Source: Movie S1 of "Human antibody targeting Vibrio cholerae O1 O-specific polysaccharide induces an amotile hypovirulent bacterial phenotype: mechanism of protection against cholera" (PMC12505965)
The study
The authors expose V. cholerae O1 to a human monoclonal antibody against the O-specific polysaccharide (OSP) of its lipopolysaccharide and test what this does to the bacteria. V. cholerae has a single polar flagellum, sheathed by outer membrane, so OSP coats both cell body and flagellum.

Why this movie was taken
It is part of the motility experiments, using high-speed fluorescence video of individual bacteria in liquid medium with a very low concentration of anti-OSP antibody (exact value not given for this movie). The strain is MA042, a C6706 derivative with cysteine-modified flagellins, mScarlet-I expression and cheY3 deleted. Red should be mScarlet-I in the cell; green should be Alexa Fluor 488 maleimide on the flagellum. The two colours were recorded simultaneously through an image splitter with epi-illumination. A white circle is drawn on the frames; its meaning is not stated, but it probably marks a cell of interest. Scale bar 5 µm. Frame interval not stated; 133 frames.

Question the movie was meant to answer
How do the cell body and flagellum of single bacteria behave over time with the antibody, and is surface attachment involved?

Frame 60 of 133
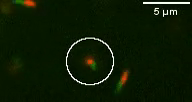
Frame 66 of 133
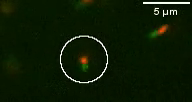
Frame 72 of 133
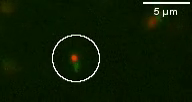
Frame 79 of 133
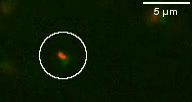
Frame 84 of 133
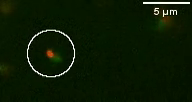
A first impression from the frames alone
A running swimmer switches within a few frames to tight looping, and its path curvature flips sign. Frames: up to frame 66 this cell runs at about 1.2 µm per frame with body and flagellum nearly collinear, its heading turning gently one way. By frames 68-72 it turns the other way in a loop of about 1 µm radius at about 0.6-0.9 µm per frame, and it keeps that sense for the rest of the movie. Established: without CheY3 a motor reversal is not expected, so a lasting change in steering needs another cause. Inference: a sudden, persistent change in the geometry of the propeller, for example a bent flagellar base held by a few bivalent antibodies, would redirect thrust off axis while the motor keeps turning. The flip in curvature sense makes a mere strengthening of the existing steering bias less likely. The cell also blurs at this point, so arrival at a surface at a new depth is a serious alternative.

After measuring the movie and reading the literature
Swimming cholera bacterium suddenly circles, then spins in place
One cholera bacterium in dilute antibody stopped swimming nearly straight, made about seven and a half tight circles, then spun almost in place; the motion best fits a cell caught at a surface, but neither the surface contact nor any role of the antibody was tested.

What could not be tested comes first: no antibody-free or Fab recording, no pilus label, no depth or local flow measurement. What follows describes one cell; its cause is inferred.

A smooth-swimming (cheY3-deleted) V. cholerae runs at about 1.2 µm per frame with its flagellum trailing in line. Between frames 66 and 69, about 0.15 s, its speed halves and its path bends into a counter-clockwise circle of 0.8 µm radius, kept for 7.45 turns. The observation is real. It is 1 cell: 0 of 2 other followed runners in this movie and 0 of 3 swimmer tracks in Movie S2 loop. Two corrections. The change in curvature sign is not telling, since both other runners flip sign while merely weaving. And the cell does not loop to the end: in frames 127-133 the body is nearly still while the cell pivots at 67° per frame, above every earlier window (maximum 54), though for only 1.08 turns.

The first reader proposed a flagellar base held bent by antibody. The thrust direction does swing off axis, from 9° to about 55°, but any circle this tight produces a large offset. The position of the circle is more informative. Its centre is nearly fixed in frames 70-98, slides left at 0.10 µm per frame in 99-125, and the body is then held. With steadier blur, this best fits a cell that reached a surface and was held, slipped, and was held again with its motor turning. V. cholerae is known to orbit surfaces through MSHA pili and then attach, and a single anchored pilus can bend a run into a circle. I give this about 60%.

Several measurements pull the other way. In frames 99-112 the looper drifts while the circled cell hardly does, the reverse of the earlier interval, so flow was not uniform or not steady. The 'fixed' centre creeps upward by about 0.5 µm. Static blobs lie at a different depth. The final pinning point is 1.2 µm from the last loop centre. Circling near a wall without attachment, a bent flagellum, or a tether made by antibody are therefore not excluded.

The paper does not describe this cell. Its legend concerns one cell's partial arrest, judged unattached because it drifts with the flow; my result does not contradict that. Figures 5 and 6 contain no tracks. What is left as new is a single example of a known sequence in dilute antibody. Tracking many cells in depth, with and without antibody and in an mshA mutant, would decide between pilus, antibody tether and bent flagellum.

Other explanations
1. Antibody-bent flagellar base or hook (the reader's idea), about 14%. For: velocity-axis offset jumps from 9° to 55°; antibody at 0.0025 µM; source states that the effect needs bivalent antibody. Against: any circle this tight gives a large offset; a fixed centre and final body pinning are not predicted; sign flips occur in non-looping runners. A bend cannot be resolved here.
2. Hydrodynamic circling near a wall without attachment, about 13%. For: steady blur, one sense of turn, possible slow flow, and a drifting centre in 99-125. Against: 0.8 µm radius is very tight and the final spin is unexplained; other swimmers curve mainly clockwise.
3. Surface tether made by antibody rather than pili, about 8%. Fits the motion equally well; untested.
4. Free helical swimming seen end-on, about 4%. For: runners A and B weave, and the projected loop aspect (0.77, 95% 0.53-0.92; 0.86, 0.59-0.95) allows tilt. Against: nearly fixed centre, stable blur.
5. Tracking, splice or overlay artefact, about 1%. Body and flagellum are followed by eye round the loop; red and green fits agree.

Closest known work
Nearest: PMC8282333 (opened, passages). V. cholerae landing with flagellum and pili labelled; a straight run bent into a circle round one anchored pilus, orbiting of 1.6 µm radius of gyration, then attachment. Differs: viscoelastic methylcellulose, pili seen, no antibody, circling can reverse sense.
PMC4624765 (opened, passages): repeated tight orbits, absent in the mshA mutant; attached cells come from orbiters. Differs: no antibody, flow or flagellar label. It cites earlier work for roaming and orbiting, which my search did not return and I did not read.
PMC7683404 (opened, passages): anti-OSP antibodies inhibit motility; flagellar tethering or kinking suggested. No circling in the passages read.
PMC3909247 (abstract only): helical swimming in P. aeruginosa.
Left as new: one example of the run-circle-spin sequence in a cheY3-deleted cell in dilute anti-OSP antibody.

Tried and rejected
Curvature flip as a sign of a new state: rejected, 2 of 2 other runners do it without looping. Overlay lettering as cause: rejected; overlay-free frames and flagellum centroids give the same drift and radius. Surface depth from static blobs: inconclusive and, taken at face value, against a shared depth. Flow from the faint left-hand cell: -0.21 to -0.11 µm/frame before frame 60, then unusable at the frame edge. Circled cell as a flow gauge: unreliable, as it swims and its motion runs opposite to the looper's drift in 99-112. Searches for antibody-induced circling: none found.

